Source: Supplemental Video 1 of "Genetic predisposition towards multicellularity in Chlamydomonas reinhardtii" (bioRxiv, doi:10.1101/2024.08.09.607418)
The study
The authors mixed ten C. reinhardtii strains in equal proportions and kept replicate populations for 40 weekly transfers under either predation by the protist Paramecium tetraurelia or selection for fast settling. They then examined isolates and founder strains for cell grouping and mode of reproduction.

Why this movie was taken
It shows the founder strain CC-2936, a unicellular strain not put through the selection experiment, as a comparison for isolates filmed the same way. Growing cells were vortexed, diluted in TAP medium and placed in a well of a 96-well plate, without predators. Imaging is transmitted light on an inverted microscope at 200x, near the centre and bottom of the well; there is no stain or fluorescent marker. Single panel. The methods state one image every 30 min for 72 h, but the file has only 76 frames, so the interval between frames and the span shown are uncertain. No clock or scale bar is visible in the first and last frames.

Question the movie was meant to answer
How do cells of this founder strain reproduce, and how are cells associated with one another over time?

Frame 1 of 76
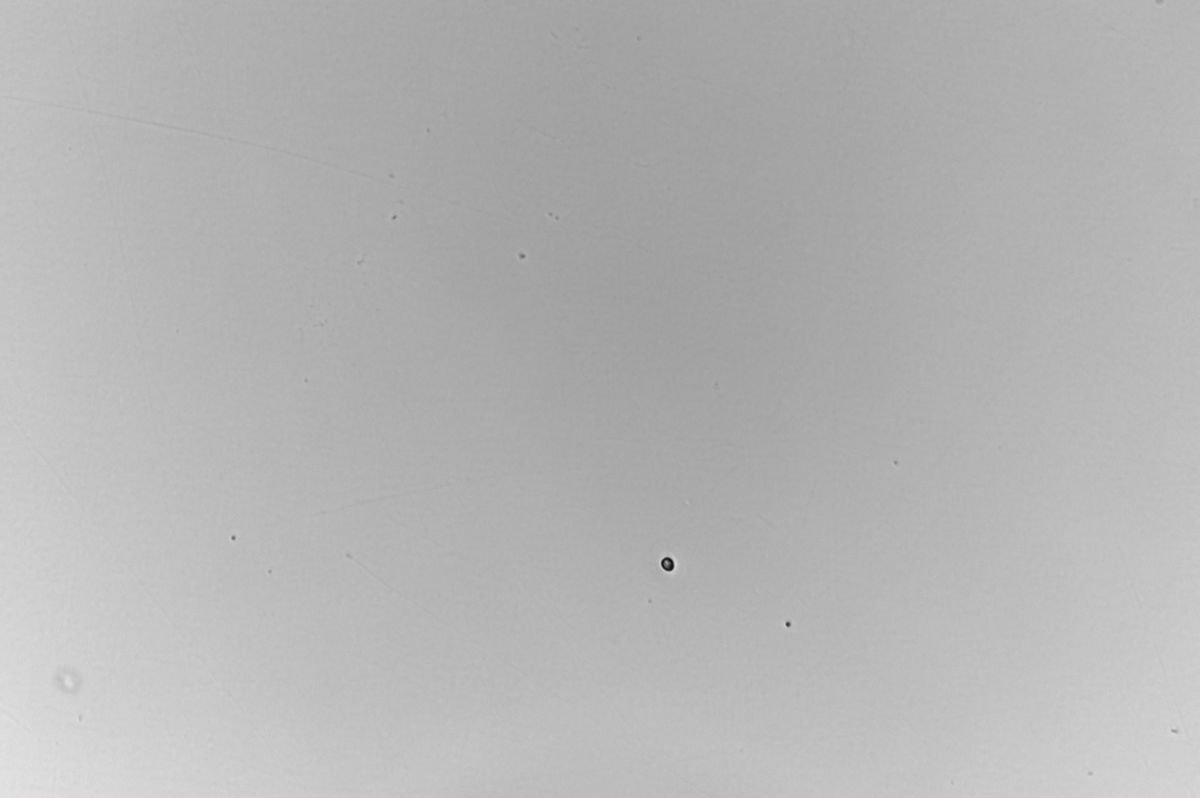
The system is a founder population of Chlamydomonas reinhardtii, a walled, single-celled green alga that normally swims with two anterior flagella and carries one large cup-shaped chloroplast. In TAP medium it can feed on acetate as well as light. In other work, this species reproduces by multiple fission: a mother cell grows to several times its starting size in G1, resorbs its flagella, then divides rapidly n times inside the mother wall to make 2^n daughters (PMC9448001). The daughters secrete a hatching enzyme that digests that wall, and they swim away. Cell grouping can arise if hatching fails, or if free cells stick together. The movie asks which pattern CC-2936 follows without predators or settling selection.

At the start the population is very sparse, as expected after vortexing and dilution. One solitary, slightly oval cell lies in focus near the well bottom, its pigmented, refractile body giving the strong contrast, with no partner attached and no internal cleavage planes resolved. It is therefore probably an undivided cell, though a single frame cannot tell whether it is swimming past, settled or about to divide. Flagella cannot be resolved here, and other cells could be above the focal plane. The much smaller specks are probably debris rather than cells.

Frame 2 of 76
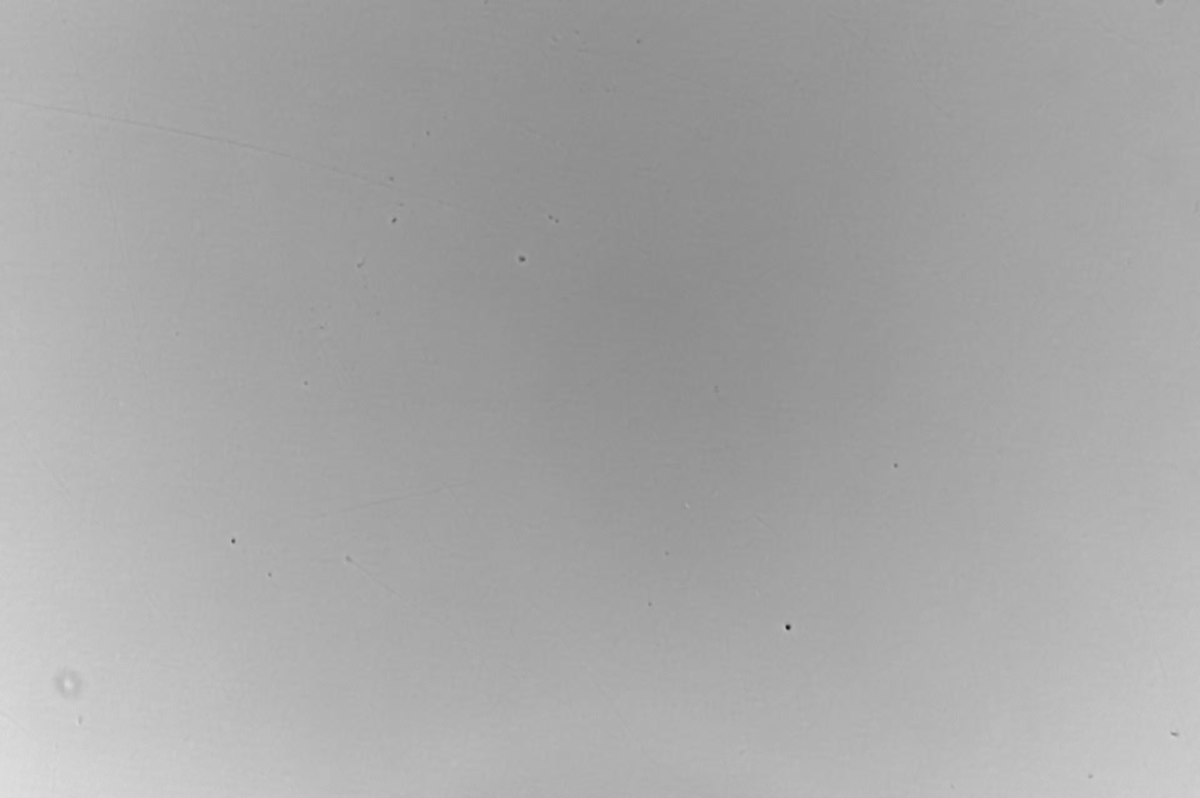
The solitary cell has left the field. It probably swam away on its flagella, which would make it a motile, free-living cell rather than one settled on the well bottom. The small specks keep their positions relative to one another, so the field itself has not moved away from the cell. They are probably stuck to the plastic, though, so they cannot rule out a current carrying off a loose cell. In other work, *C. reinhardtii* swims at roughly 100 µm/s, enough to cross a field this size in seconds, far less than the likely gap between frames.

Division followed by hatching and dispersal is also possible, but no daughters, cluster or obvious empty mother wall remains at the site. Its loss from view therefore says nothing yet about how this strain reproduces.

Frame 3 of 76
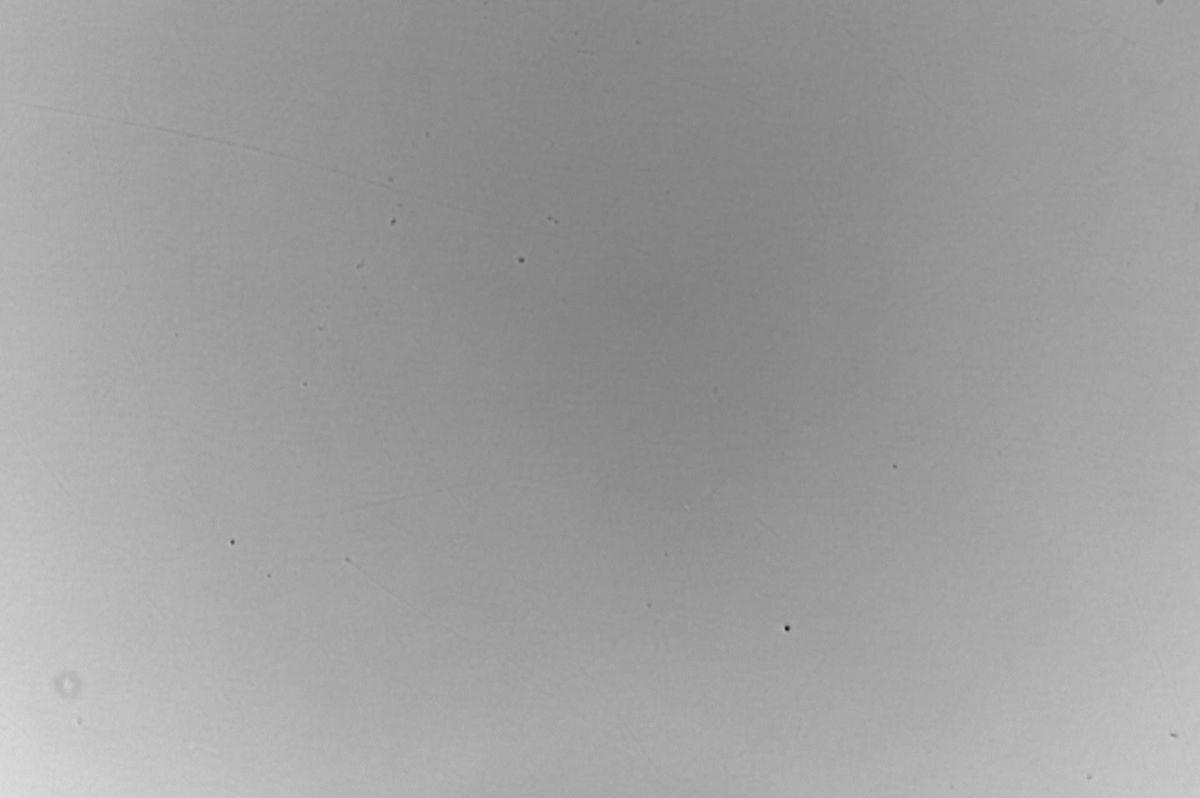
No cell has entered or settled in the field, so the population shows no growth, division or grouping here over this interval. The small specks keep their size, shape and arrangement, including one close pair, which supports reading them as debris on the plastic; a living, growing cell would be expected to enlarge eventually, though one interval is too short to exclude that.

The continued absence fits a very dilute inoculum whose few cells are probably swimming elsewhere in the well or above the focal plane. It does not show that they have stopped growing, since cells outside this thin plane could be enlarging in G1 unseen. Nor does it distinguish swimming away from being carried off as the explanation for the first cell's departure.

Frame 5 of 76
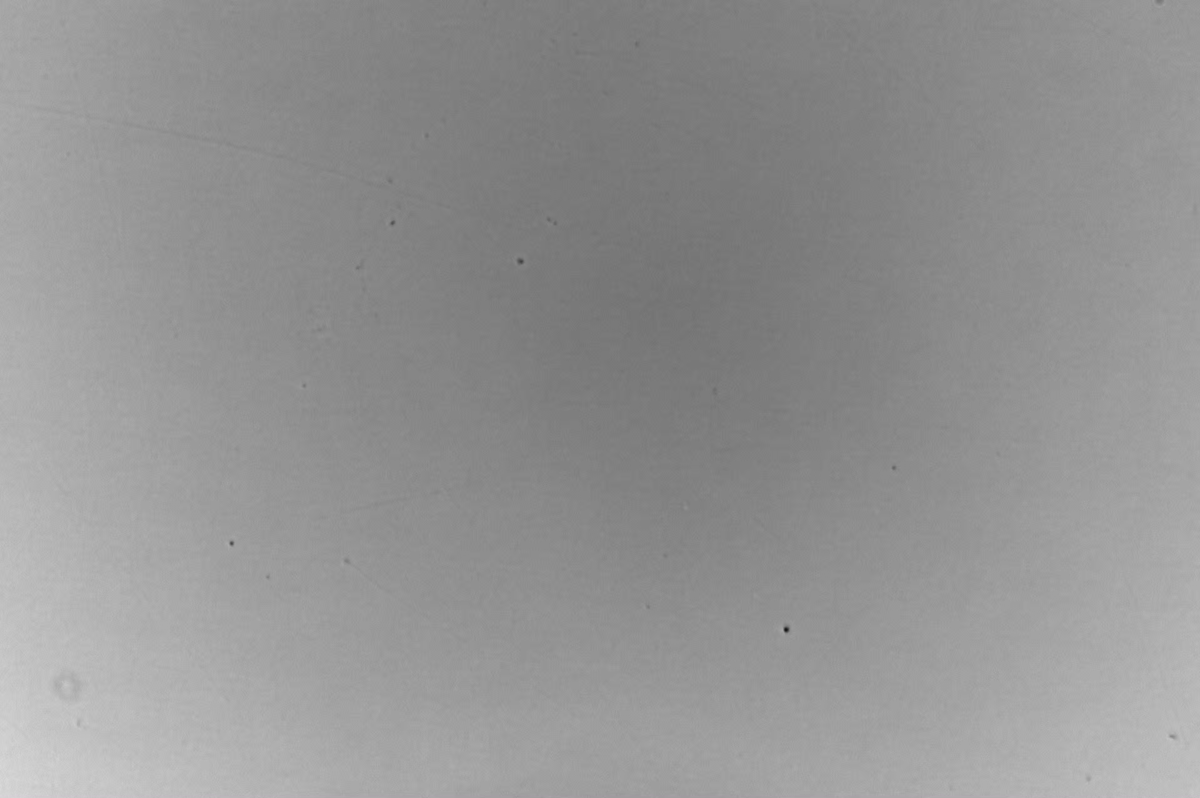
No cell entered, settled or divided in view over these two intervals, so the population has now left this patch of the well bottom empty for four consecutive frames. The specks again stay in place without enlarging or splitting, which slightly strengthens the case that they are debris rather than small cells.

The long vacancy shows that few cells are at this plane when each image is taken. That fits a very dilute culture whose cells are probably swimming elsewhere, though they could equally have settled outside the field. Growth in G1 could be continuing unseen, and reproduction and grouping remain untested until a cell stays here long enough to divide or its offspring appear.

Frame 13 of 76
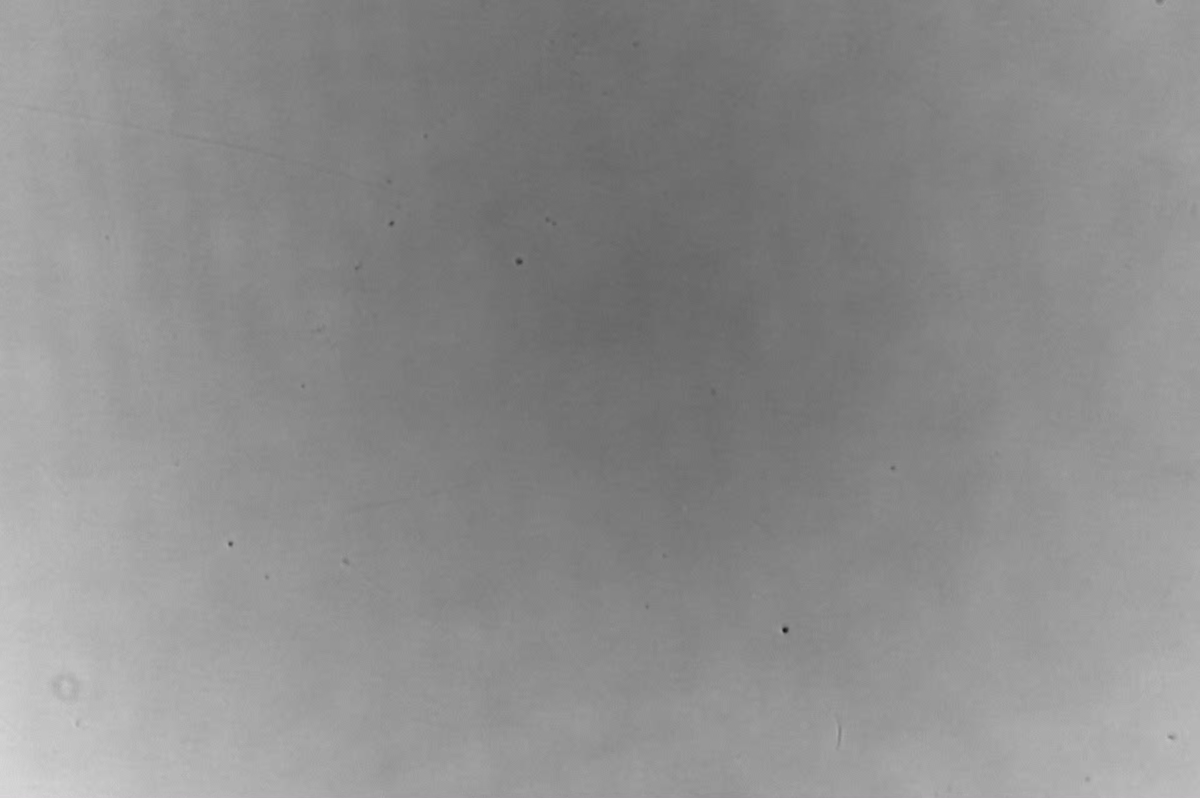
The population still places no cell on this patch of the well bottom, but there may be a first indirect sign of algae higher in the well. From about frame 9 the once-smooth background becomes mottled, with broad, soft patches that change between frames and are strongest now. Cells swimming or gathering far above the focal plane could cast such blurred shadows, and a growing population would deepen them. Condensation on the plate lid could do the same, so I would not yet count this as growth.

The specks have neither enlarged nor divided across eight intervals, which further favours debris over living cells. A thin, curved thread has appeared near the lower edge and stayed put; it is probably a settled fibre, as it lacks the rounded, pigmented body of a *Chlamydomonas* cell. Division, hatching and grouping remain unobserved.

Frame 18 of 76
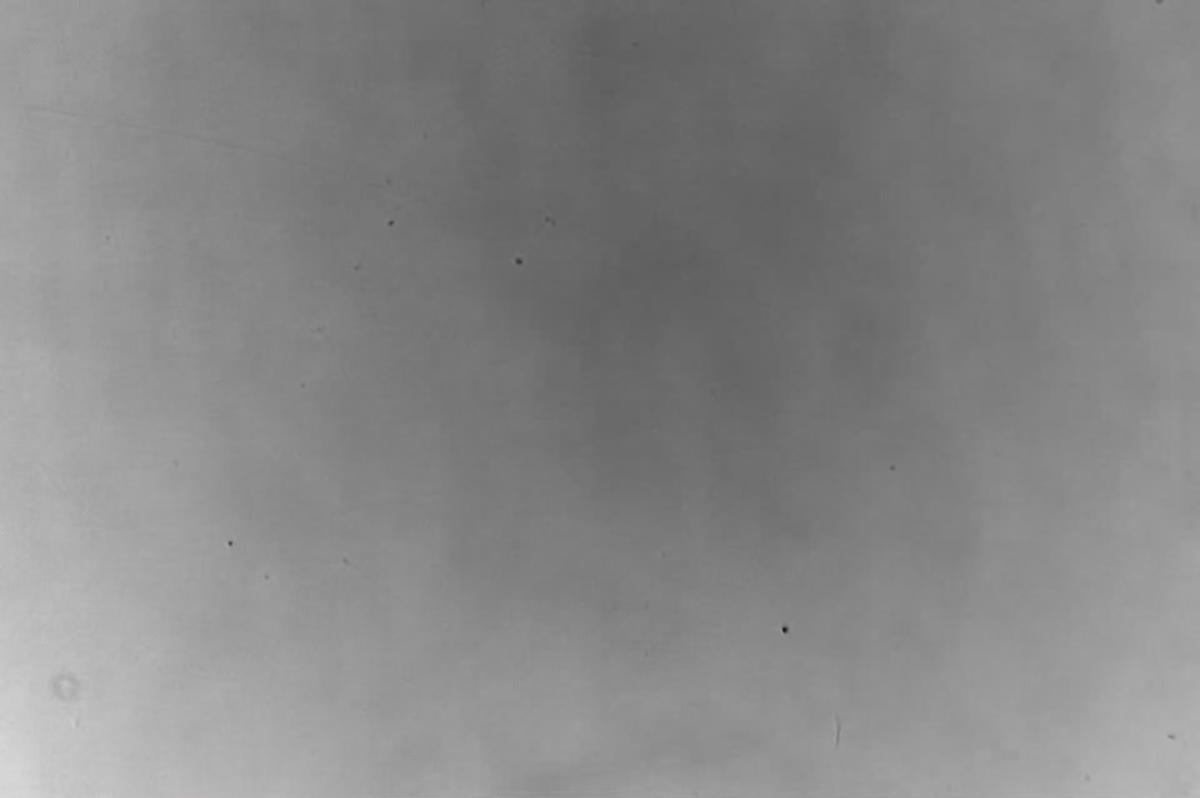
The population still leaves this patch of the well bottom without a recognisable cell, and no division, hatching or grouping occurs in view over these five intervals. The specks again hold their places without enlarging or splitting, as inert debris would.

The only gradual change is overhead: the soft shading becomes somewhat darker and broader across the middle of the field, while its finer pattern still shifts from frame to frame. If algae are multiplying higher in the well, their chlorophyll and cell bodies would absorb and scatter more of the light, giving this kind of deepening shadow. Lid condensation or a change in the meniscus would look much the same, so the indirect case for growth is only slightly stronger. Continued emptiness at the bottom would fit daughters that separate and swim rather than heavy clusters that sink, but with no parent or offspring in view, that remains a guess.

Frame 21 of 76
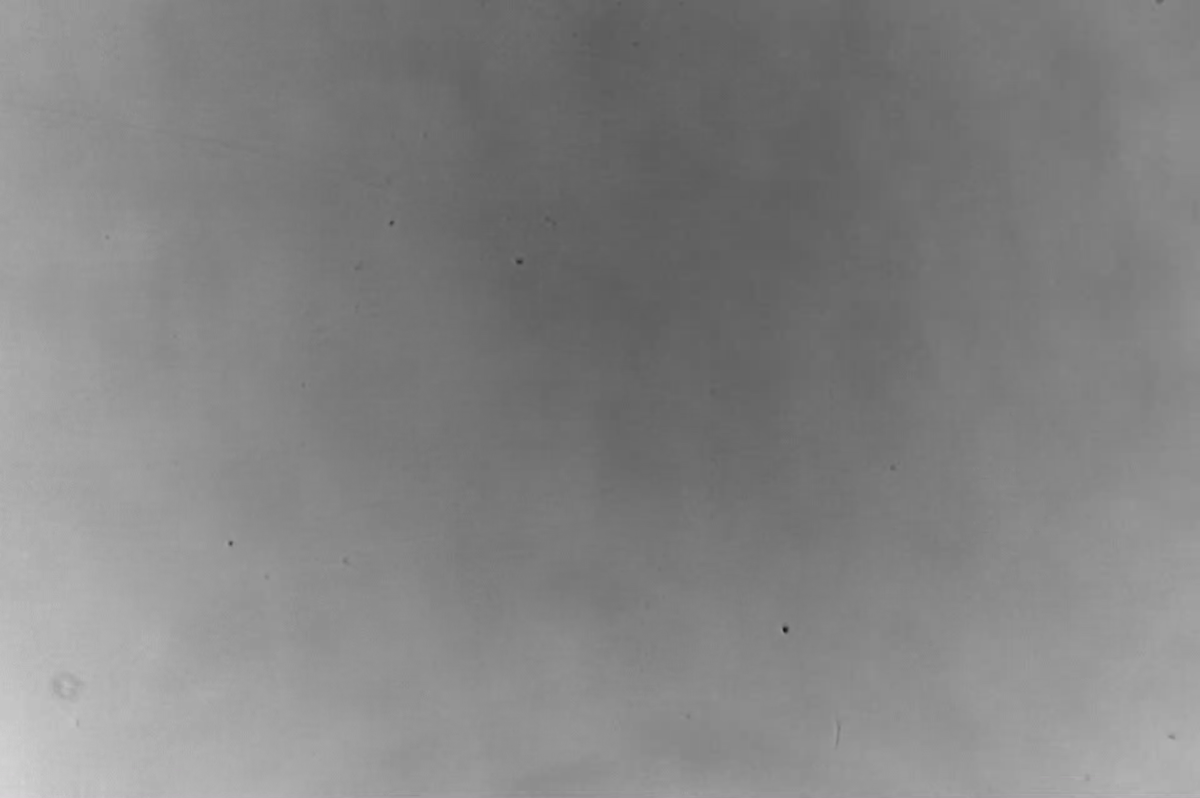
The population did not visibly change over these three intervals: no recognisable cell settles on this patch of the well bottom, and none divides, hatches or joins another in view. The specks remain fixed and unenlarged.

The overhead shading persists over the same central region, and its small differences are no greater than the shifts between neighbouring frames, so the deepening noted earlier has not clearly continued. This does not argue strongly against growth. In other work, *C. reinhardtii* in TAP typically takes many hours to double, and at the stated 30 min spacing this stretch would be only about 1.5 h, during which most cells could be enlarging in G1 without adding to their number. A shadow that keeps its place also fits lid condensation or the meniscus, so it remains weak evidence for algae higher in the well. How CC-2936 cells reproduce and whether daughters separate is still untested here.

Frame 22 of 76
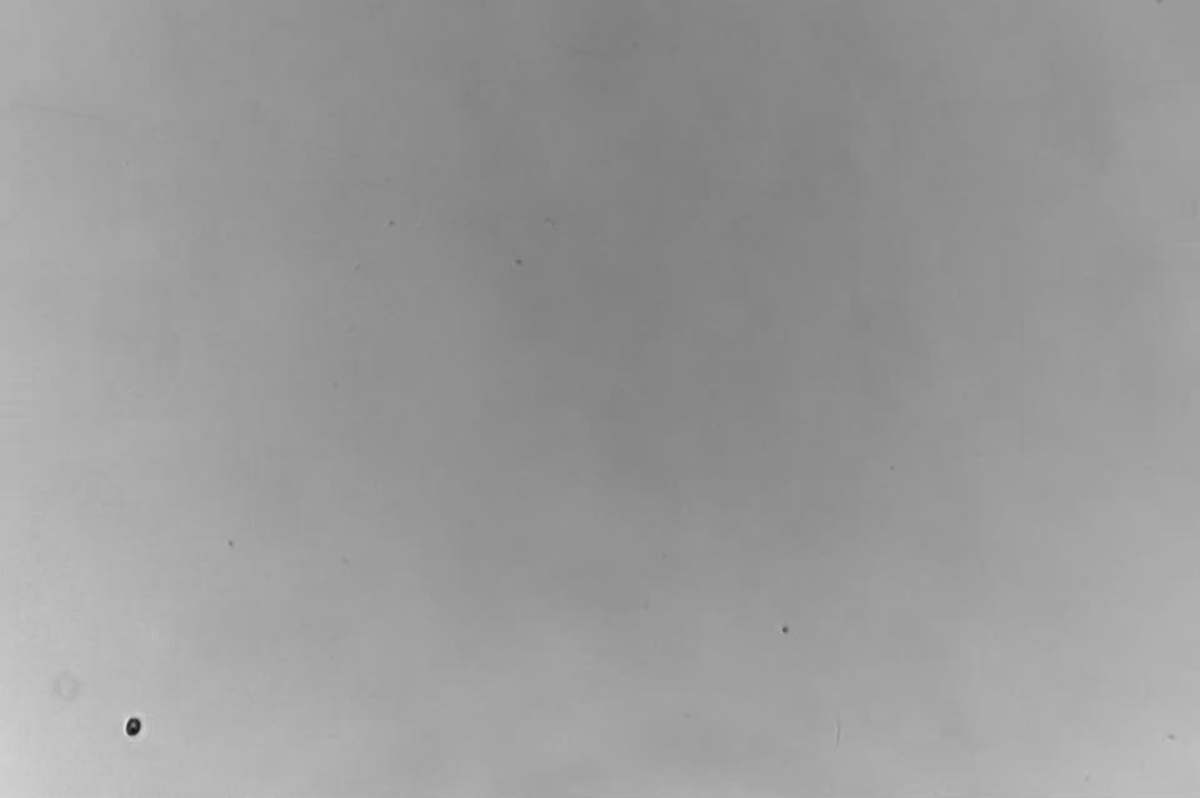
A single alga has arrived at this patch of the well bottom, the first recognisable cell here since the opening frame. Nothing occupied its position in the previous frame, so it did not grow from one of the specks; it probably swam in, though sinking or drifting would look the same. Its slightly oval, dense body with a brighter centre fits one walled *Chlamydomonas* cell, and no sister or cluster is attached. Cleavage planes and flagella are not resolved, so it could be swimming past, growing in G1 or preparing to divide.

Its arrival confirms that whole cells remain in the well, but one visitor is not evidence of multiplication. The overhead shading has also lightened, which weakens the earlier suggestion that it reflects a growing population and favours condensation or illumination. The faint ring nearby was already present, so this cell cannot have just shed it as a mother wall.

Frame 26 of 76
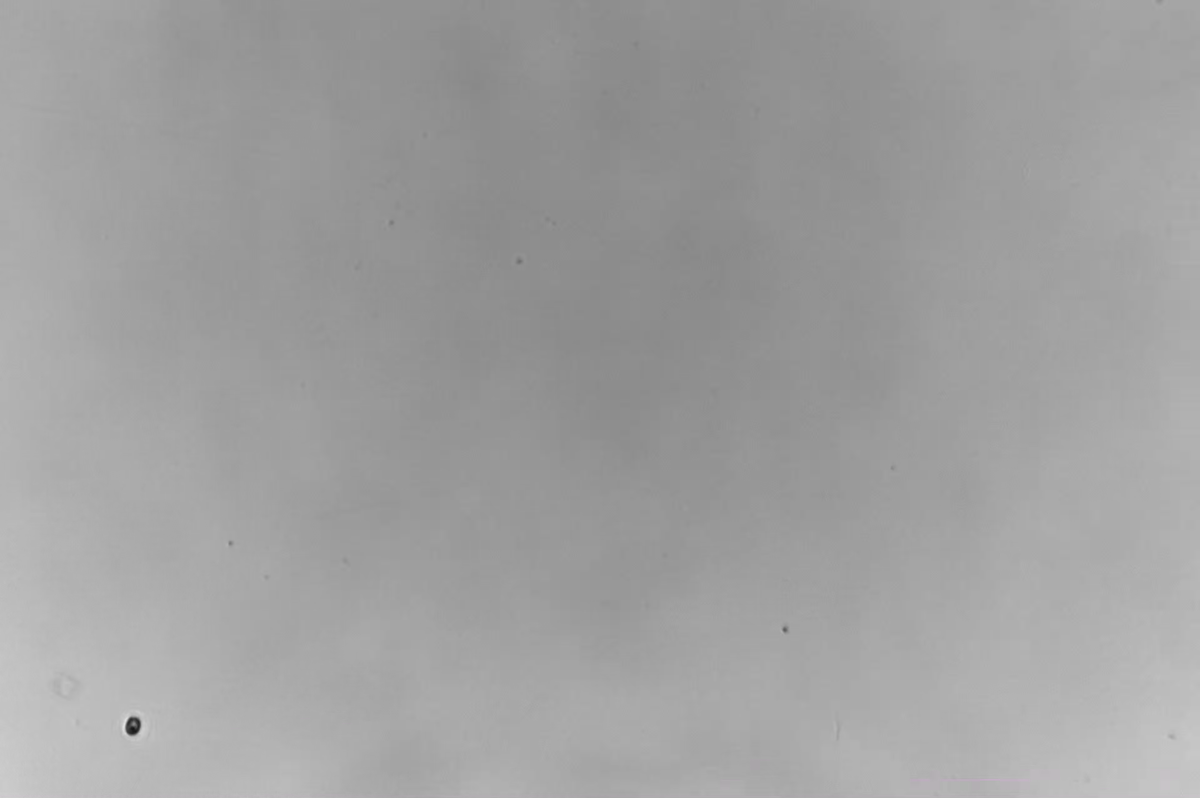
The alga has settled and is probably growing. It holds the same spot on the well bottom in all five frames, about 2 h at the stated spacing, which rules out the earlier possibility that it was only swimming past. It neither swims off nor glides visibly. In other work, *C. reinhardtii* can stick to surfaces by its flagella, especially in blue light, and it resorbs its flagella just before dividing (PMC3273483). Either could hold this cell here.

Its outline enlarges by roughly 7–10% in area from frame 22 to frame 26, while a debris speck stays the same size, so focus is an unlikely cause. That fits a living cell in G1, and makes injury or death a less likely reason for its stillness. Its dense body and bright centre stay single, with no cleavage plane or daughter. No other cell has joined it. For the first time, one cell is staying long enough that a division could be followed here.

